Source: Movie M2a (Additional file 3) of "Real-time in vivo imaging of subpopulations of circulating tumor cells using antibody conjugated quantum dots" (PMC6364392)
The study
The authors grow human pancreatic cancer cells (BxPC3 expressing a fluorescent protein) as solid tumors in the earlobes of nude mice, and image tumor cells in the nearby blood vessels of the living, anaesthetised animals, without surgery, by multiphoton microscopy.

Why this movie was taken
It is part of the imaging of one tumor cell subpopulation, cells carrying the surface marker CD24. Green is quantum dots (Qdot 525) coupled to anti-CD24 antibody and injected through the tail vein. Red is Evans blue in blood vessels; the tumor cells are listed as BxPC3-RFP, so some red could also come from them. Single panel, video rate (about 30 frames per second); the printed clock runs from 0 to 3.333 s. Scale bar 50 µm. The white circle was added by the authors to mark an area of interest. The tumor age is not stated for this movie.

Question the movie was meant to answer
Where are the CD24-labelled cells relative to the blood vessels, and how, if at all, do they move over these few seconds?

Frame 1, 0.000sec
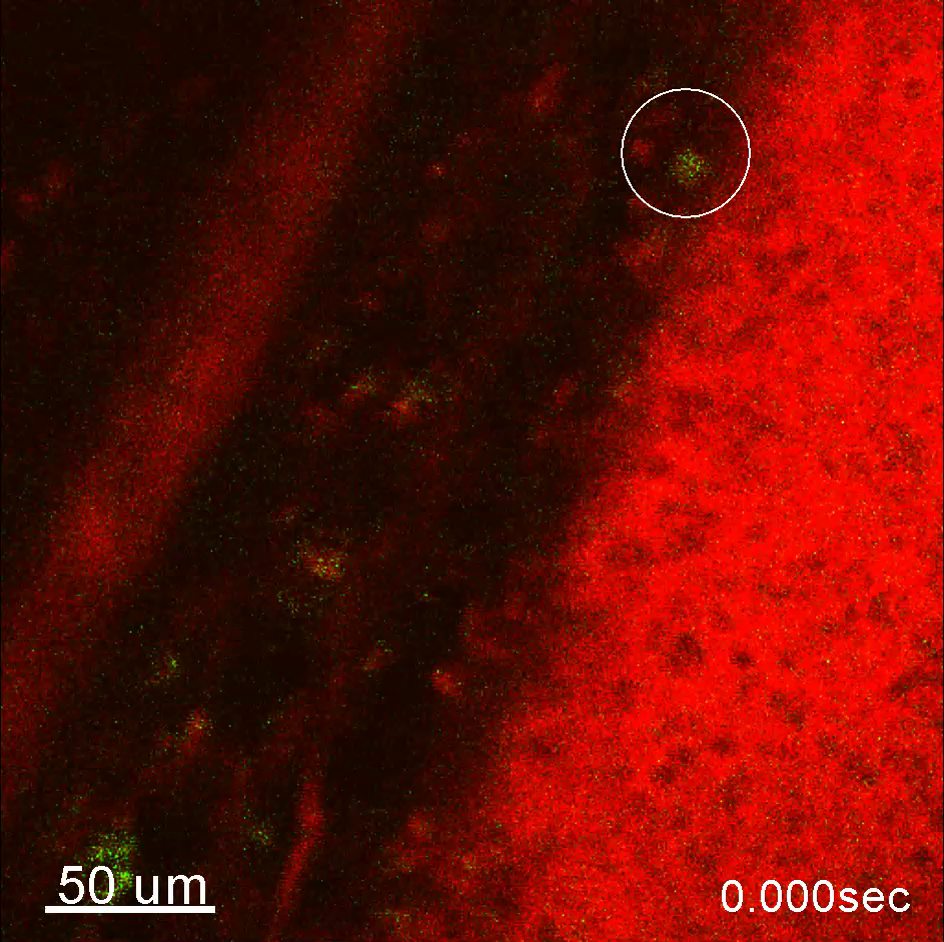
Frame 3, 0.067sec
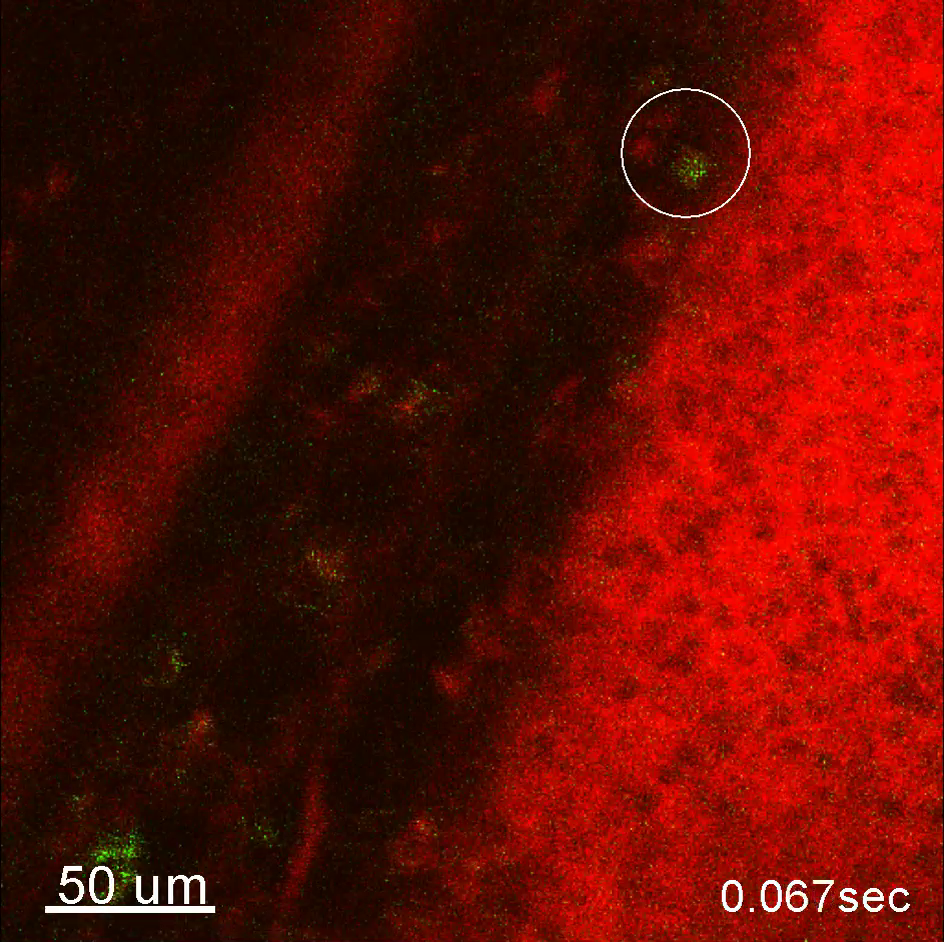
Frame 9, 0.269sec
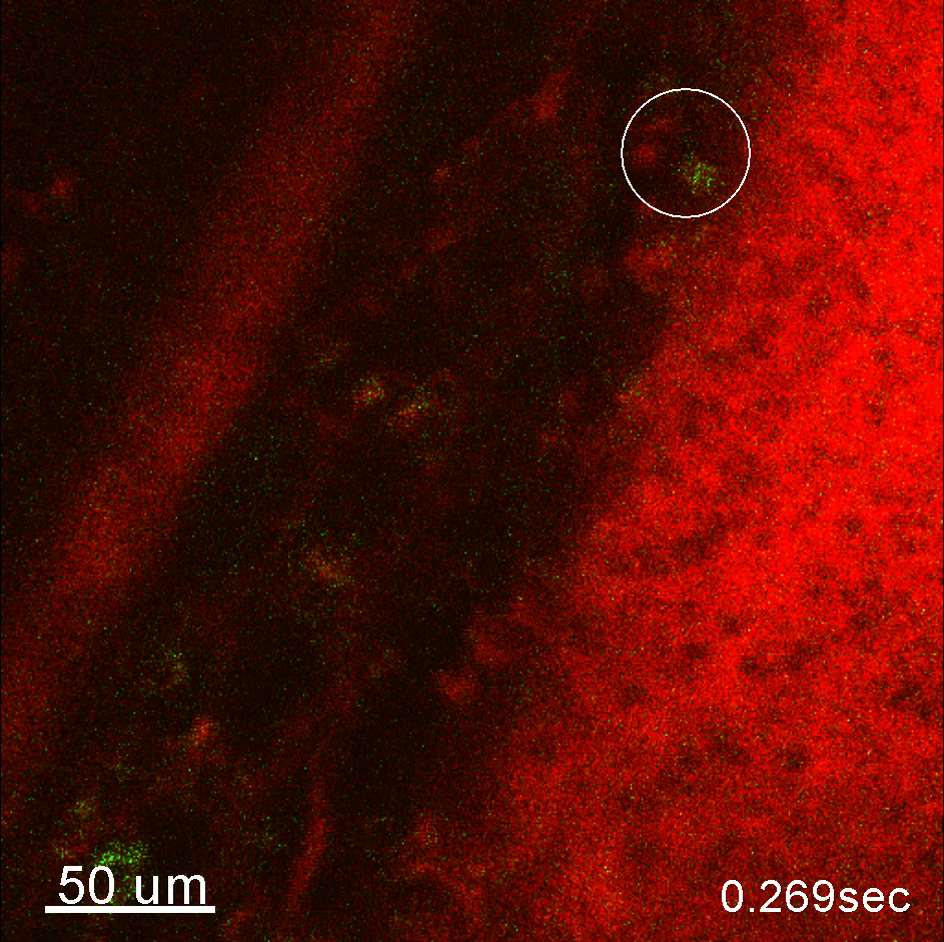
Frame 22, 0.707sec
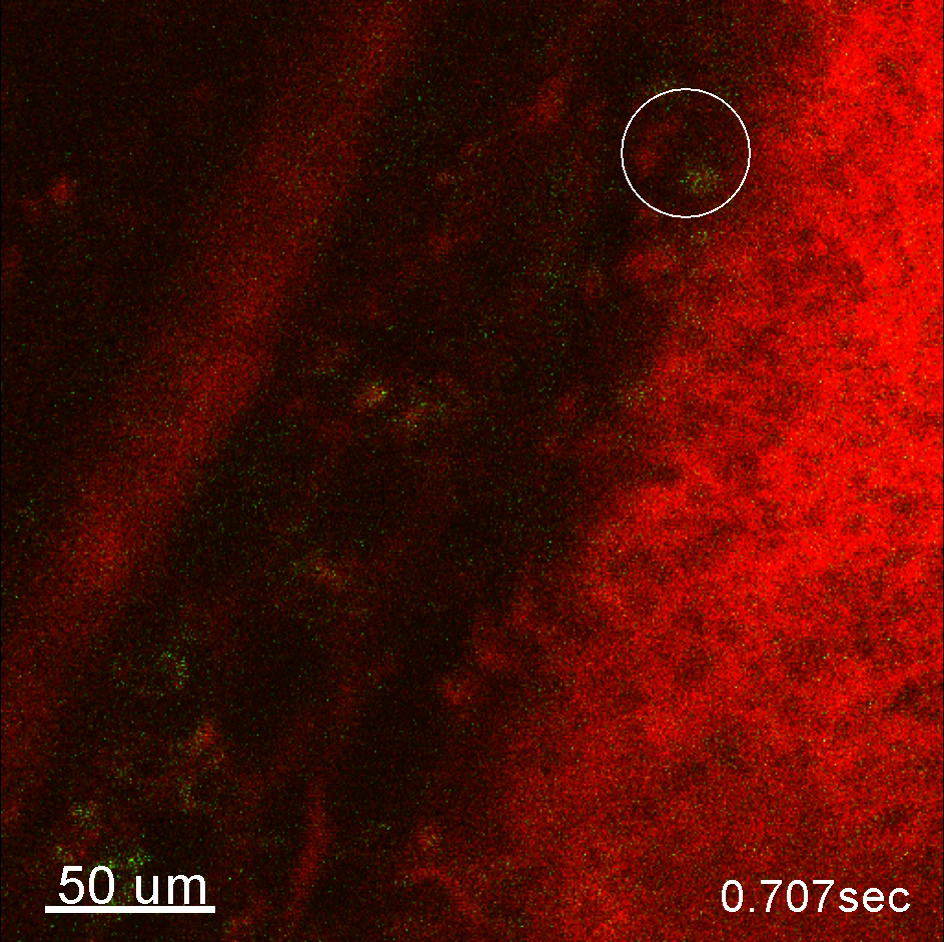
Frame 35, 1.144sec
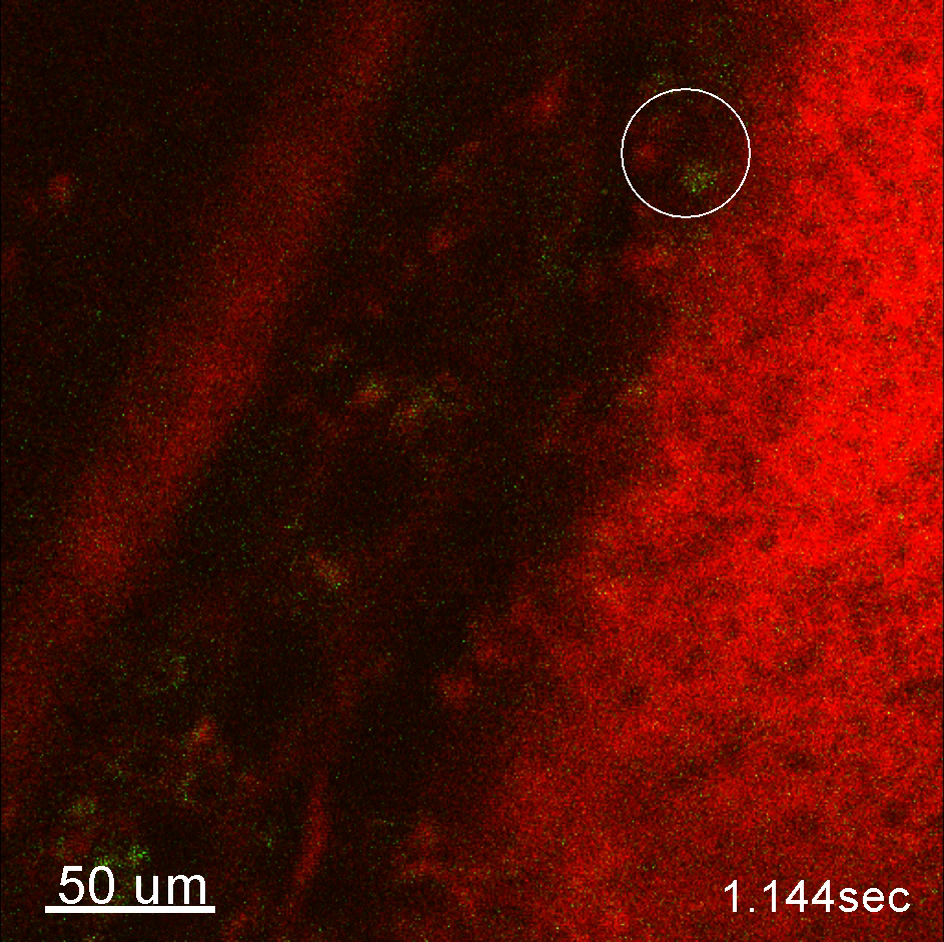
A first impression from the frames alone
CD24-labelled cells form at least two classes: mostly quantum dots alone, or quantum dots plus Evans blue/RFP. Seen: the circled cell and the large patch by the narrower vessel are dominated by quantum-dot signal. The mid-tissue patch and several smaller spots carry both channels, most clearly around frames 1, 42, 47 and 97. Background: the implanted BxPC3 cells are listed as RFP-expressing. Inference: if RFP is detected in this channel, the double-signal patch is a better candidate for a CD24-positive tumor cell than the circled one. The circled cell could be a host cell or phagocyte that took up quantum dots, or a tumor cell with weak RFP. Evans blue uptake could equally explain the double signal. The relative red signal therefore bears directly on whether the circled object is a tumor cell.

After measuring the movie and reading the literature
Green "tumor cells" carry varying amounts of red
In one field, 15-18 green-labelled spots outside the vessels differ strongly and stably in red signal, but whether they form two classes cannot be settled, and the red cannot identify tumor cells because the vessel dye shares that channel.

The question is whether red content separates the CD24-labelled objects and says which are tumor cells. The deciding tests cannot be run: there is no recording without Evans blue, no isotype dots, no tumor-free ear and no cell marker. The two-class claim also fails to be established. One-group and two-group fits win by turns depending on background rule, and with 15-18 objects only tight classes would have been visible. A continuum is not proven either.

What is seen. Objects between the vessels differ strongly in red relative to green, from 0.04 to 3.8 among 15 green-positive blobs. The order is stable through the movie. The mid-tissue patch has a ratio near 1.9, the circled cell 0.4-0.5, and the core of the large patch almost none. The mid patch behaves as one object: red and green share an outline and brighten together as the tissue twice moves through focus, which explains frames 42, 47 and 97.

Leakage does not explain the mixed objects. Fast green spots in blood leak 8-10% into red, and 14 of 15 blobs exceed that. A stricter comparison with random tissue leaves 9 of 15. For the circled cell the red follows the green shape, but 1-6.5% of positions along the same vessel edge give as much red. So 'quantum dots alone' is doubtful for it, and its own red is probable rather than shown. Several weaker spots lose red or green when the background ring changes.

In Movie M1, a separate field, only 2 of 22 green objects are strongly mixed. M2b is the same recording.

What it means. Evans blue and RFP share one channel, and 9-23 of 61 tissue blobs are red with almost no green. Red therefore neither confirms nor excludes a tumor cell. The leading explanation, inferred only, is host cells such as macrophages holding two blood-borne labels. Ear-skin perivascular macrophages do capture circulating dextran and nanoparticles, and antibody-coated quantum dots reach macrophages. The five-minute delay argues against heavy uptake. Variable RFP in tumor cells remains possible, since RFP is visible in this system without Evans blue.

The paper calls these objects CD24+ CTCs. Its Fig 5 shows the mixed colours without comment, and its ratio plot concerns the solid tumor. What remains is a modest caveat about identity in one field.

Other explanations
(1) CD24-positive BxPC3-RFP tumor cells with variable RFP, about 25%. FOR: RFP is visible in this channel without Evans blue and varies from cell to cell (Fig 2 a check, Fig 6c); mid-patch colours share shape and focus. AGAINST: Evans blue is in the same channel; fast CD24 spots, the authors' CTCs, show red only at 8-10% of green over plasma, although dye displacement and clipping weaken that test. Red-only blobs do not argue against it.
(2) Autofluorescence, about 15%. FOR: broad emission; phagocytic autofluorescent macrophages exist in mouse skin (PMC9619110); static green patches appear in M3 where the dot is far-red, though its tumor cells carry GFP. AGAINST: ratios from 0.04 to 3.8 need very different emitters.
(3) Chance overlap or neighbouring objects, about 10%; likely for the pair at (395,392); unlikely for the mid patch.
(4) Leak or vessel-edge background, about 5% overall; accepted for the large-patch core and not excluded for the circled cell's red.
Separate question, two classes versus continuum: undecided.

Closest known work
Nearest: PMC4961461 (opened, passages): mouse-ear dermal perivascular macrophages take up blood-borne dextran and nanoparticles, so sessile cells carry injected labels. Same: ear dermis, intravital, double-labelled cells. Differs: no tumor, Evans blue or quantum dots.
PMC2713715 (opened, passages): i.v. antibody-quantum dots in xenograft mice go to macrophages, tumor localisation independent of antibody. Differs: liver and excised tumor.
PMC9619110 (opened, passages): autofluorescent skin macrophages are the phagocytic ones. Differs: flow cytometry.
PMC8093439: title and opening only.
Left as new: only the per-object red/green spread among objects this paper calls CD24+ CTCs, in one field plus a weaker second.

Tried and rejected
My earlier claim of a continuum is withdrawn: the first test omitted the mid patch through a brightness mask and used one background rule; redone with it, the answer depends on the rule. Earlier 'about half of the blobs are red-only' is corrected to 23 of 61 (9 of 61 strictly). Fixed-mask ring subtraction on unregistered frames was biased by the vessel and replaced. The first registration call failed and was redone. Random-position null: 9% of low-green tissue positions exceed R 5 and 3% exceed R 10, so weak red in small spots is not evidence. Fast spots as RFP test: red 8-10% of green, inconclusive. No paper found on Evans blue marking phagocytes in this setting.

